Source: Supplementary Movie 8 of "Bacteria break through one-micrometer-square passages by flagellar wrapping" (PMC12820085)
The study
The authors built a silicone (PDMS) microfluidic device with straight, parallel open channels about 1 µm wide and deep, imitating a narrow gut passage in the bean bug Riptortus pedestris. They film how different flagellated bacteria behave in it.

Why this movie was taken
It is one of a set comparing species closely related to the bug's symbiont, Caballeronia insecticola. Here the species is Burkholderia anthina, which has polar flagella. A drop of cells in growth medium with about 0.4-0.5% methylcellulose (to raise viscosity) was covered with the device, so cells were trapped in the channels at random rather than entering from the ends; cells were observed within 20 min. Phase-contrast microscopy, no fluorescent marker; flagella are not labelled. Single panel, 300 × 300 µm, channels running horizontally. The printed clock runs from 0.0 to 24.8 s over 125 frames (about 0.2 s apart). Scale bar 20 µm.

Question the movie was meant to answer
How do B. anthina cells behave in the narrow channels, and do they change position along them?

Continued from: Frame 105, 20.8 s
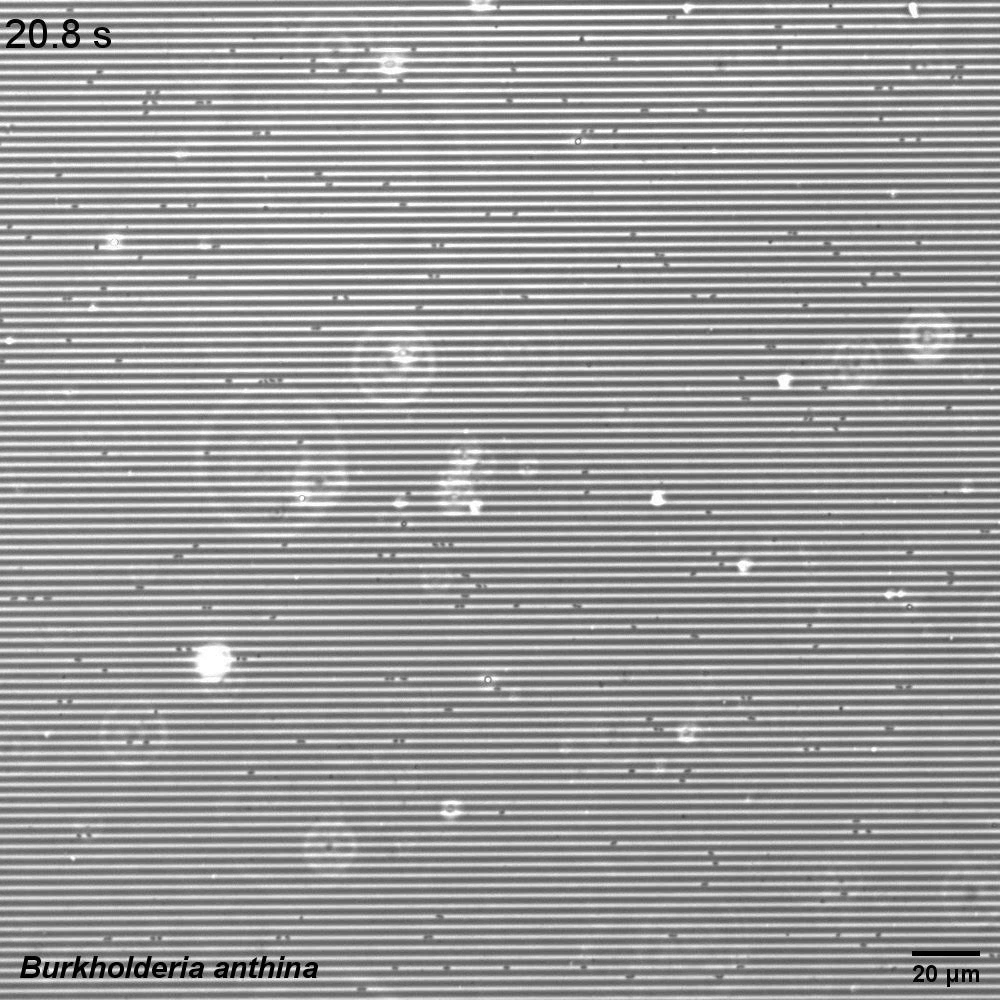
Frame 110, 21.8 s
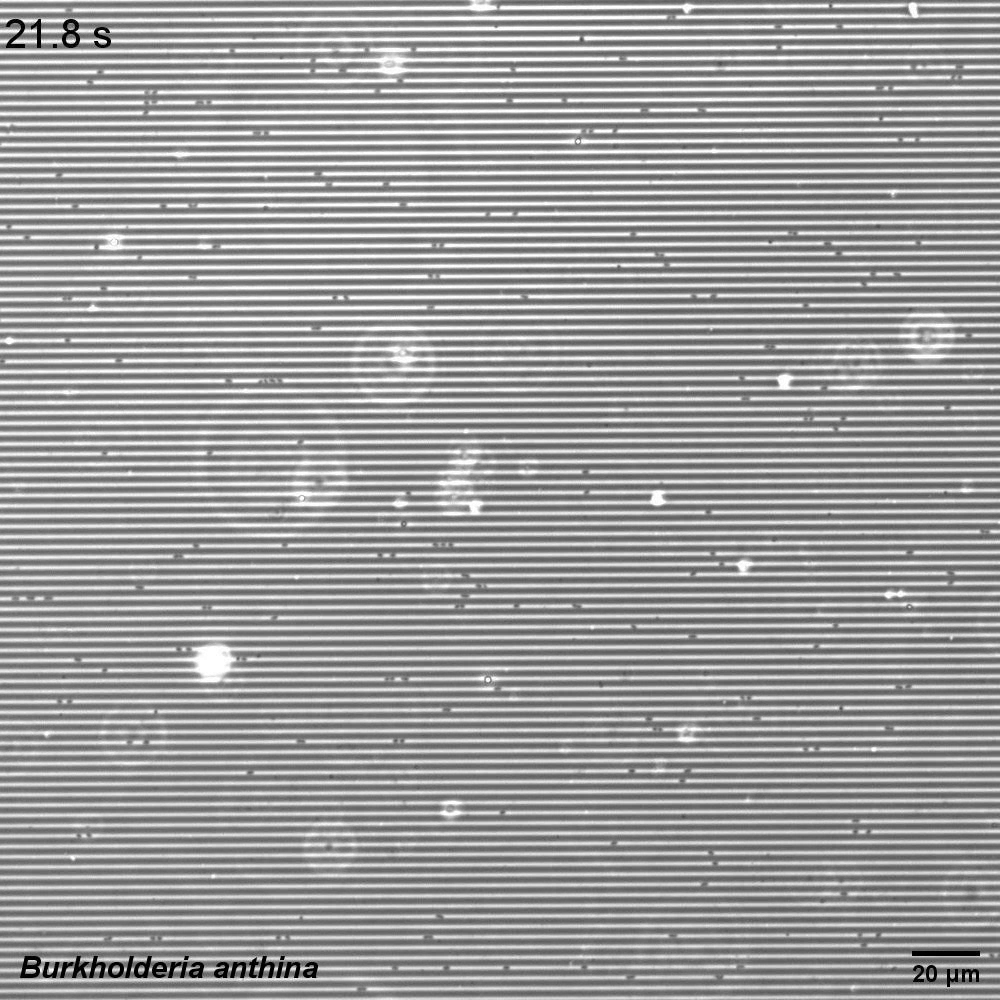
Two *B. anthina* cells sustain strong thrust in the same second while most others stay in place. A lower-right rod slides 7–8 µm along its channel, close to three body lengths, while a rod two channels below it stays put. The displacement builds up over the whole second instead of ending in an early jump, so its motor and filament probably keep turning with little interruption. Near the lower right corner, the rod that had been moving away from its channel-mate reverses and runs about 6.5 µm back toward it, mostly within 0.8 s, then halts. The passage itself therefore does not limit these cells to 2–3 µm/s. Momentary wall contact or motor state may explain the usual creep better than a fixed drag limit.

The rod above the ringed particle left of centre speeds up again to about 3.5 µm/s, with its heading unchanged since its latest turn, and one near the top right of centre gains almost 3 µm the same way. Opposite shifts are only about 1 µm, within jiggling, so direction alone says less here. The still neighbours remain the evidence against flow.

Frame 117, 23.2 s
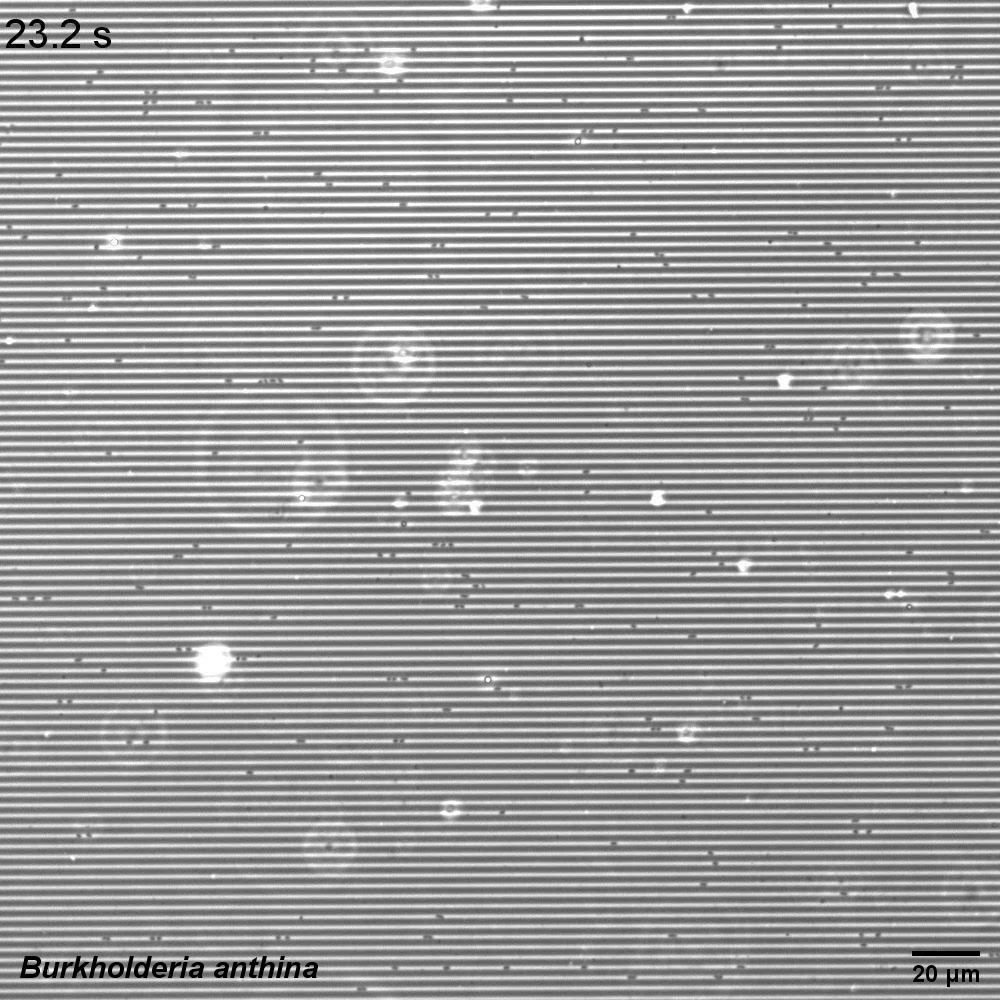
One *B. anthina* cell makes by far the longest uninterrupted run I can follow, so polar-flagellated propulsion can work well in a passage this tight. The rod above and slightly ahead of the ringed particle left of centre, which has switched direction several times, travels about 16 µm along its channel, roughly 11 µm/s, with the heading it took up at its last turn. It advances across the whole interval without a clear pause, easing off toward the end, while a rod in the adjacent channel stays put. Continuous rotation at reduced drag, a faster motor, or a new filament arrangement such as wrapping could each explain this. The flagella are invisible, so these cannot be separated.

In the lower right, the rod that had just run 7–8 µm reverses and gives back about 5 µm, mostly gradually, while a rod two channels below holds still. It is probably the same motor turning the other way, and its slower return shows that thrust need not be equal in the two directions. Together these cells again argue against flow. Most others shift 2–3 µm or less, so strong thrust remains an exception rather than a response of the whole population.

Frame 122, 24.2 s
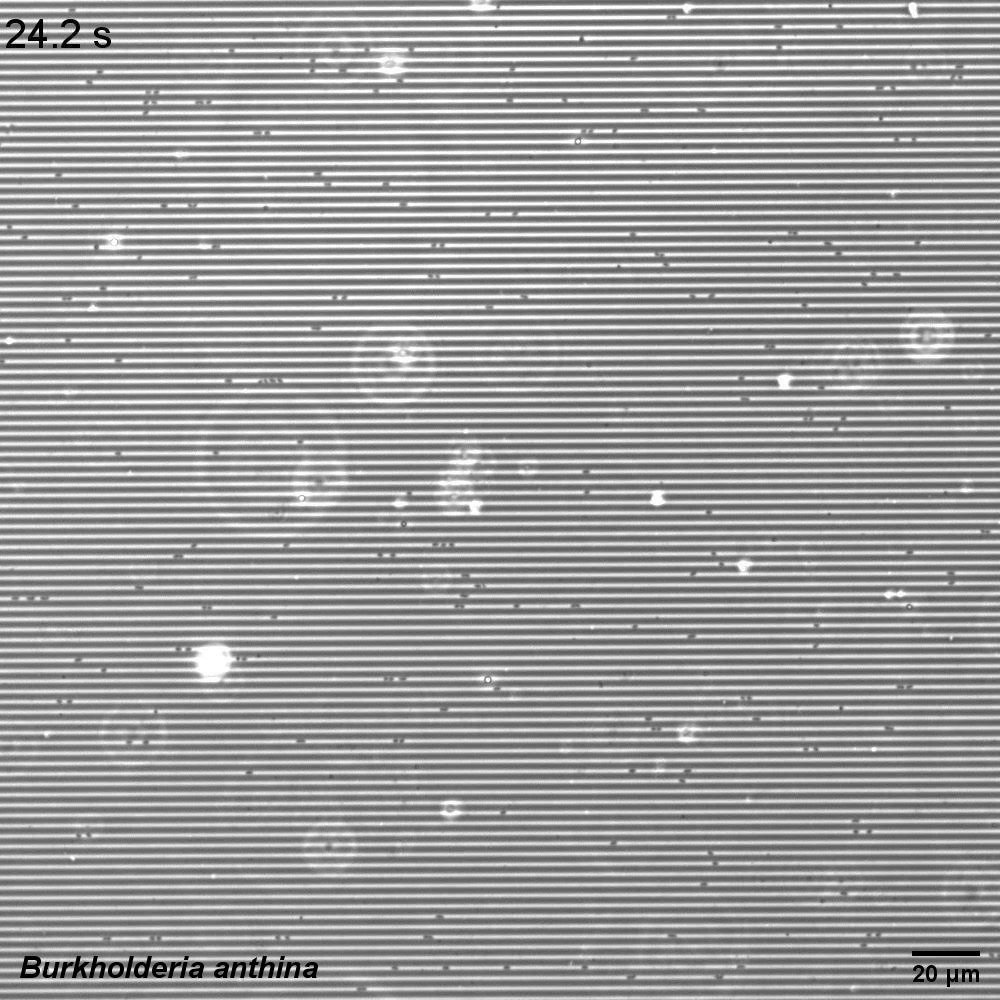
Strong thrust has lapsed again: the *B. anthina* sprinter slows from about 11 to roughly 1.5 µm/s, covering only about 1.5 µm more, comes to a halt and edges back at the end. Its fast run was therefore a burst rather than a lasting change of swimming mode. A motor pause, renewed wall contact, or loss of a favourable filament arrangement could each end it.

The clearest mover is now the rod at the far right, beyond the ringed particle there, which creeps about 3.5 µm with a steady heading, so its flagellum is probably turning against steady drag. In the left part of the array, well above the large bright particle, a rod that had hardly moved since about 5 s until the last interval covers nearly 3 µm, most of it late in the second. Near the lower right corner, the rod returning to its channel-mate gains another 2 µm. A few other rods shift about 1 µm, too little to separate propulsion from jiggling, and I see no continued run lower right of centre.

Nearly all other cells hold position, so confinement still permits travel, but useful thrust remains intermittent and limited to a few cells.

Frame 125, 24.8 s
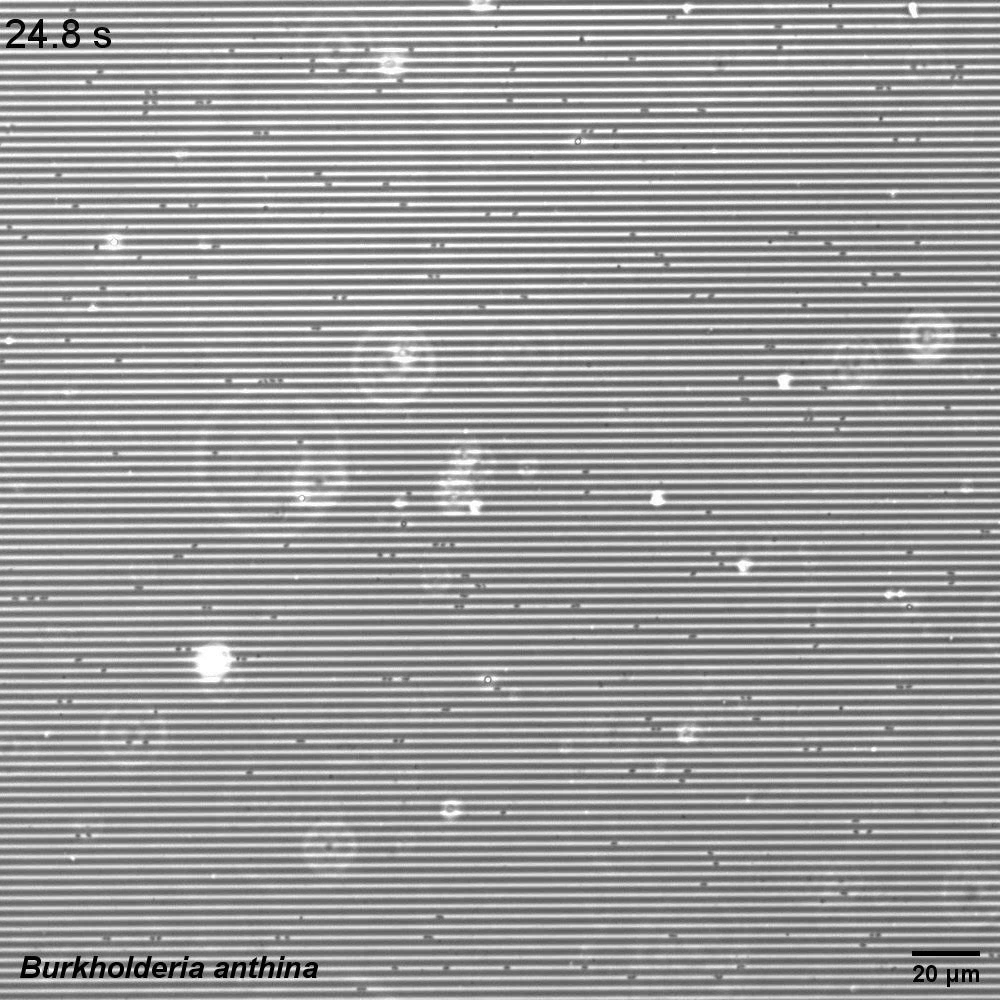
The array ends in near-stillness: *B. anthina* cells make almost no net progress over these last 0.6 s. The clearest exception is the recent sprinter above the ringed particle left of centre, which has turned again and backs up about 2 µm, roughly 3.5 µm/s, while rods in nearby channels stay put. The far-right rod goes on creeping nearly 2 µm with its heading unchanged. In the upper right, rods shift only about 1 µm, too little to separate weak drive from jiggling.

Over the whole record, a passage this tight has permitted polar-flagellated travel, including one run near 11 µm/s, but useful thrust has been rare and intermittent, and frequent reversals have cancelled much of it. The lone shuttling rod near the lower right corner ends beside the channel-mate it started from. Since most cells never visibly travelled far, inactive motors, wedged bodies and hindered filaments all remain possible. Flagellar wrapping can be neither supported nor excluded without labelled filaments.

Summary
*Burkholderia anthina* swims by turning polar flagella. Channels about 1 µm wide reduce its movement to one axis, and wall drag and viscous medium oppose its thrust. From 0 to 24.8 s most of some 220 rods kept their places, while about 20, fewer than one in ten, travelled 4 µm or more at some time. Neighbours stayed still or moved oppositely, so each mover was probably self-propelled.

Travel was mostly creep at 1–4 µm/s, broken by pauses and bursts: about 8 µm in the first 0.6 s, 8 µm/s at 7.0–10.0 s, about 10 µm/s near 11.6 s, 12 µm/s near 12.6 s, and one run near 11 µm/s at 21.8–23.2 s. At least ten movers backed up by several micrometres without turning round. The most active rod ranged over 27 µm, changed direction about eight times and finished only 2–3 µm from its start. One lower-right rod gained about 21 µm overall, but even it ran back once.

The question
Most *B. anthina* cells stay nearly in place, jiggling at most, while a small minority change position along the channels, intermittently and often in both directions. The movie answers the positional part clearly. Comparing 0.0 with 24.8 s shows most rods unmoved, but endpoint frames also hide shuttling: the rod near the lower right corner goes about 12 µm out and back between 7.0 and 10.0 s.

It answers only partly how the cells behave. The flagella are unseen, so stopped motors, hindered filaments and wedged bodies look alike, and wrapping cannot be judged here. Companion films of the same kind of device and length show many more long runs in *C. insecticola*, *Pandoraea norimbergensis* and *Salmonella*, so such channels do not by themselves stop swimmers. Without unconfined *B. anthina* from this preparation, confinement still cannot be separated from poor motility in general.

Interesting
1. Active cells reverse. The most active rod moved about 21 µm one way by 14.6 s and ended slightly past its start. One just below and right of centre moved about 7 µm toward a still channel-mate by 8.8 s, then nearly 6 µm back by 14.6 s. Motor reversal, switching a polar bundle between push and pull as in *Pseudomonas putida* (PMC5711944), would let trapped cells back out, but limits net progress. Confidence in the reversals is high, in their cause moderate. Labelled flagella and a non-switching chemotaxis mutant would test this.

2. Stillness is not permanent. A rod beside the bright spot in the upper left sat still for over 11 s, then ran about 9 µm; another at left rested for about 17 s before moving. Conversely, an upper-right rod covered about 16 µm by 7 s, then stayed put to the end. Many still cells may thus be paused or caught rather than dead. Confidence is moderate. Viability dye and labelled filaments would separate these.

3. Wrapping may be what is missing. In the companion fluorescence film, flagella of the few *B. anthina* cells shown in thickened medium trail from the pole, while some *C. insecticola* cells carry them coiled round the body. That would fit the poor progress here, but those cells were few, hardly swam, and were not in channels. Labelled *B. anthina* inside channels would decide.

4. A touching pair in the upper right separated: one member slid steadily by about 5 µm from 12 s to the end, near 0.4 µm/s, while the other twitched by a few micrometres and ended where it began. They could be sisters or chance companions. Confidence in kinship is low.

